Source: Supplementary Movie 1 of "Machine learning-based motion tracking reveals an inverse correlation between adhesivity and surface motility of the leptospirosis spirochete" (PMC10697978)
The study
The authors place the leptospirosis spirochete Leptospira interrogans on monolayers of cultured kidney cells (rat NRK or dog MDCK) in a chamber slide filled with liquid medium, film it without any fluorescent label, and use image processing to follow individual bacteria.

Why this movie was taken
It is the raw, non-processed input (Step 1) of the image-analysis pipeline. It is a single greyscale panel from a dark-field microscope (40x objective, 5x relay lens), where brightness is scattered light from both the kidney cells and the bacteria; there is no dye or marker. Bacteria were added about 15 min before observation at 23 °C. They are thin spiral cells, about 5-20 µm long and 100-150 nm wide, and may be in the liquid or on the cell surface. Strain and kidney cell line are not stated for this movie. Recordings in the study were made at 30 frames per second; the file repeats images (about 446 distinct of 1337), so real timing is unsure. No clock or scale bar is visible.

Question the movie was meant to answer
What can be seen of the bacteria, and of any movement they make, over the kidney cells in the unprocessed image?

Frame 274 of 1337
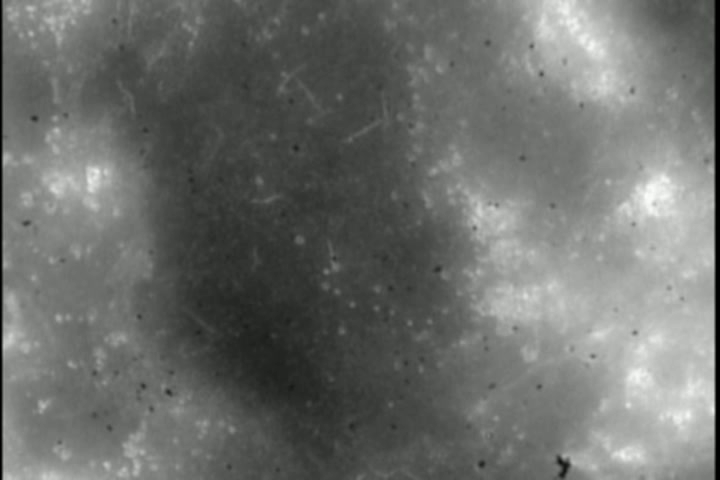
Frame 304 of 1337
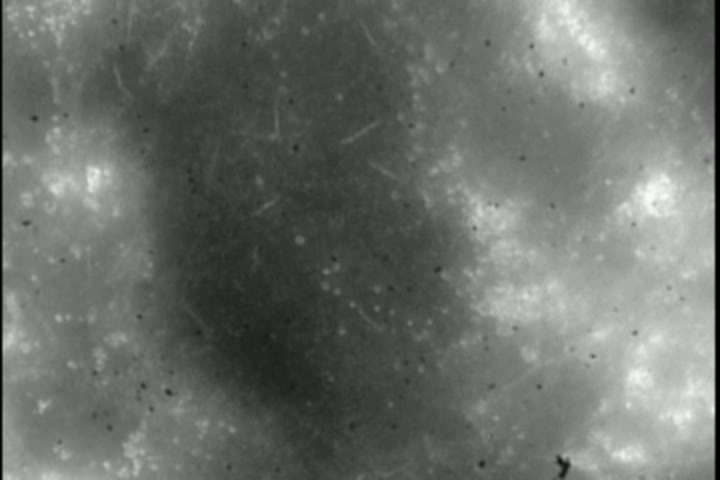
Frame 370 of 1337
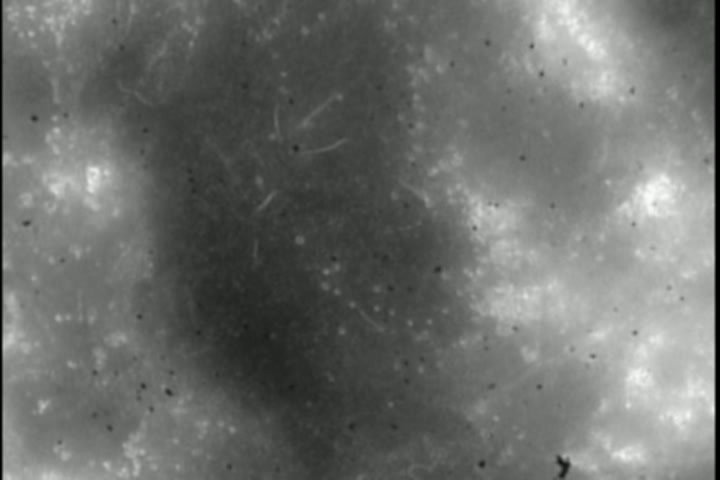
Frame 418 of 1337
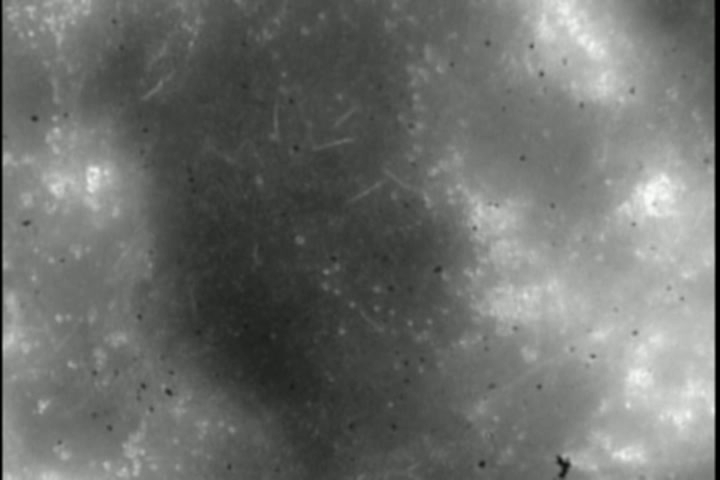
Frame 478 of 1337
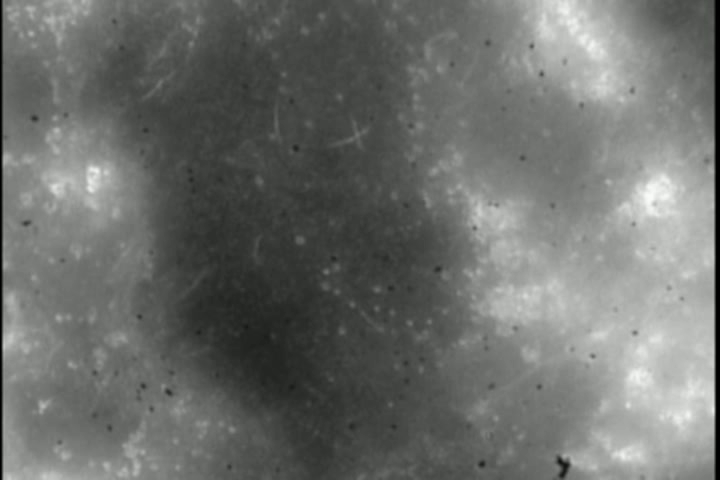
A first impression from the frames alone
Defocused leptospire appears to turn in one sense through most of a full circle with little net travel. The notes recorded several separate 'swings' of a faint cell. In order, the frames fit one continuous counterclockwise turn: diagonal (268-274), upright (304-306), leaning the other way (344-382), progressively flatter (418-496), slightly tilted past flat (573), diagonal again (611-622), steep the other way (649), nearly flat (687-725). Its centre stays in about the same place until roughly 649, then shifts. Rotational Brownian motion should wander both ways, so a one-way turn would suggest steady motor-driven torque: a cell tethered at one point, or one whose two ends are in states that cancel translation. Leptospires are known to rotate without swimming when their two ends take the same shape, but slow in-plane turning of the whole body is a different motion. It is inference that this is one cell, because it fades between sightings.

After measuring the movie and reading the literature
A leptospire turns steadily almost in place
In one recording, one faint, out-of-focus Leptospira above kidney cells turned in one sense for about one and a half full circles while its middle moved less than its own body length, far more than random tumbling of a passive rod that size would give.

What is missing comes first. There is one cell, in one recording, with no motor-dead control, no flow tracer, no focus steps and no view of the cell ends. The turn is seen; its cause is not tested.

The first reader pieced together a slow turn from scattered frames and doubted that it was one cell. With the static background removed, it is one. The faint rod can be followed from the first frame past frame 724, apart from a brief crossing by a bright swimmer. A rod fit gives +539 degrees, anticlockwise on screen, in what would be 8 s at 30 frames per second. The authors' own thresholded movie gives 546 degrees, so my processing did not make it. The turn starts earlier and is longer than claimed, though its rate is uneven. In 41 track segments only one other exceeded 180 degrees, and that cell turned clockwise while travelling and pausing. It is not a repeat.

Chance does not explain the turn. A passive 10 um rod should wander about 28 degrees in that time, 56 if 6 um long. Using this cell's own angular noise, the turn is still 6-8 standard deviations out. Flow is less firmly excluded than I first wrote: seven neighbours did not co-rotate, but three of them hardly moved and are probably attached, so only four inform on flow.

In the first 260 frames the stillest body point lies 1.6 um from the middle, which argues against an end tether. After frame 400 there is no fixed point, and the cell slides along its axis and drifts about 8.5 um net. That later behaviour counts against any lasting pivot and favours tight near-wall circling with reversals about as much as my preferred reading, a motor-driven couple with thrust nearly cancelled. I cannot separate these.

The source paper follows centroids; its 'cell rotation' is rolling about the long axis calculated from speed. Fig. 2, which shows this recording, does not plot body angle. The nearest paper that I opened says leptospires with symmetric ends rotate without migrating; others report stalling, surface-bent circles in H. pylori and slow reorienting modes in H. suis. What is left as new is a steady in-plane sweep of one leptospire's long axis. I found no account of it in limited searches, and the pieces are known.

The deciding test is both ends in view, with focus steps, in motile and motor-dead cells: opposed ends predict yaw only in symmetric states near a boundary.

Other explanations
1) Rotational Brownian motion: rejected by theory for a free 6-10 um rod, about 2%, but without a non-motile control. 2) Different cells passing through focus: rejected to frame 724 by continuous frames, overlays and S2, about 2%. 3) Flow made by neighbours or the chamber: four usable neighbours did not co-rotate, and a cell about 150 px away turned the other way; opposite turning at a distance could also occur between paired vortices, so this is not a full exclusion. About 12%. 4) Tether at one end: disfavoured, ends move with rms 12 and 25 px against 3.5 px for a point near the middle (frames 1-260), and the cell later drifts; about 4%. 5) Weak off-centre contact for part of the time, motor driven: fits frames 1-260 but not 400-724; about 25%. 6) Tight near-wall circling with frequent reversals: axial velocity averages near zero but is noisy (-4 +/- 27 px/s), and the cell shuttles about 5 um along its axis near frames 400-590, which favours this rival; the unchanged sense is against it but is not a strict test. About 27%. 7) Opposed ends beside a boundary (best explanation): about 28%. 5-7 are all active and can overlap.

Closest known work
Nearest, opened: PMC8837006, L. interrogans with symmetric ends (Spiral-Spiral or Hook-Hook) 'rotates without net migration'. Same: motors run with little translation. Left as new: the long axis itself sweeping in one sense through 539 deg, in one cell; whether this cell had symmetric ends is not known. PMC7065911 (opened): leptospires stall when both motors turn the same way; no yaw in passages read. PMC7434897 (opened): reversals and force; no in-plane turn in passages read. PMC7419657 (opened): crawling and adhesion on kidney cells; no yaw in passages read. PMC7834020 (opened): H. pylori near a surface swims in circles from unequal drag; translating circles, different bacterium. PMC6158295 (opened): bipolar H. suis in EE/WW modes is slow with large reorientations, and cites magnetotactic cells tumbling in place with symmetric flagella; close analogue, not a steady one-way turn. PMC6356978 (not opened, opening only): model of two helical flagella near surfaces. Older tethered-Leptospira work, recalled only, was not found or read; it could hold the same motion.

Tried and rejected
Identity switching: rejected to frame 724. Tracker artefact: rejected by S2; attached cells in a separate region-based tracker turn under about 10 deg. Shared handedness: the other large turner is clockwise, so no support, n too small. Fainter cells turn faster: not significant over 41 segments (brightness rho -0.21, p=0.18; width rho 0.09, p=0.57). Fixed end pivot: rejected; a lasting off-centre pivot: also not found after frame 400. Clockwise cell as a second example of turning in place: rejected because it travels and pauses. Neighbour flow test: weakened after recheck, since three of seven neighbours are nearly motionless.

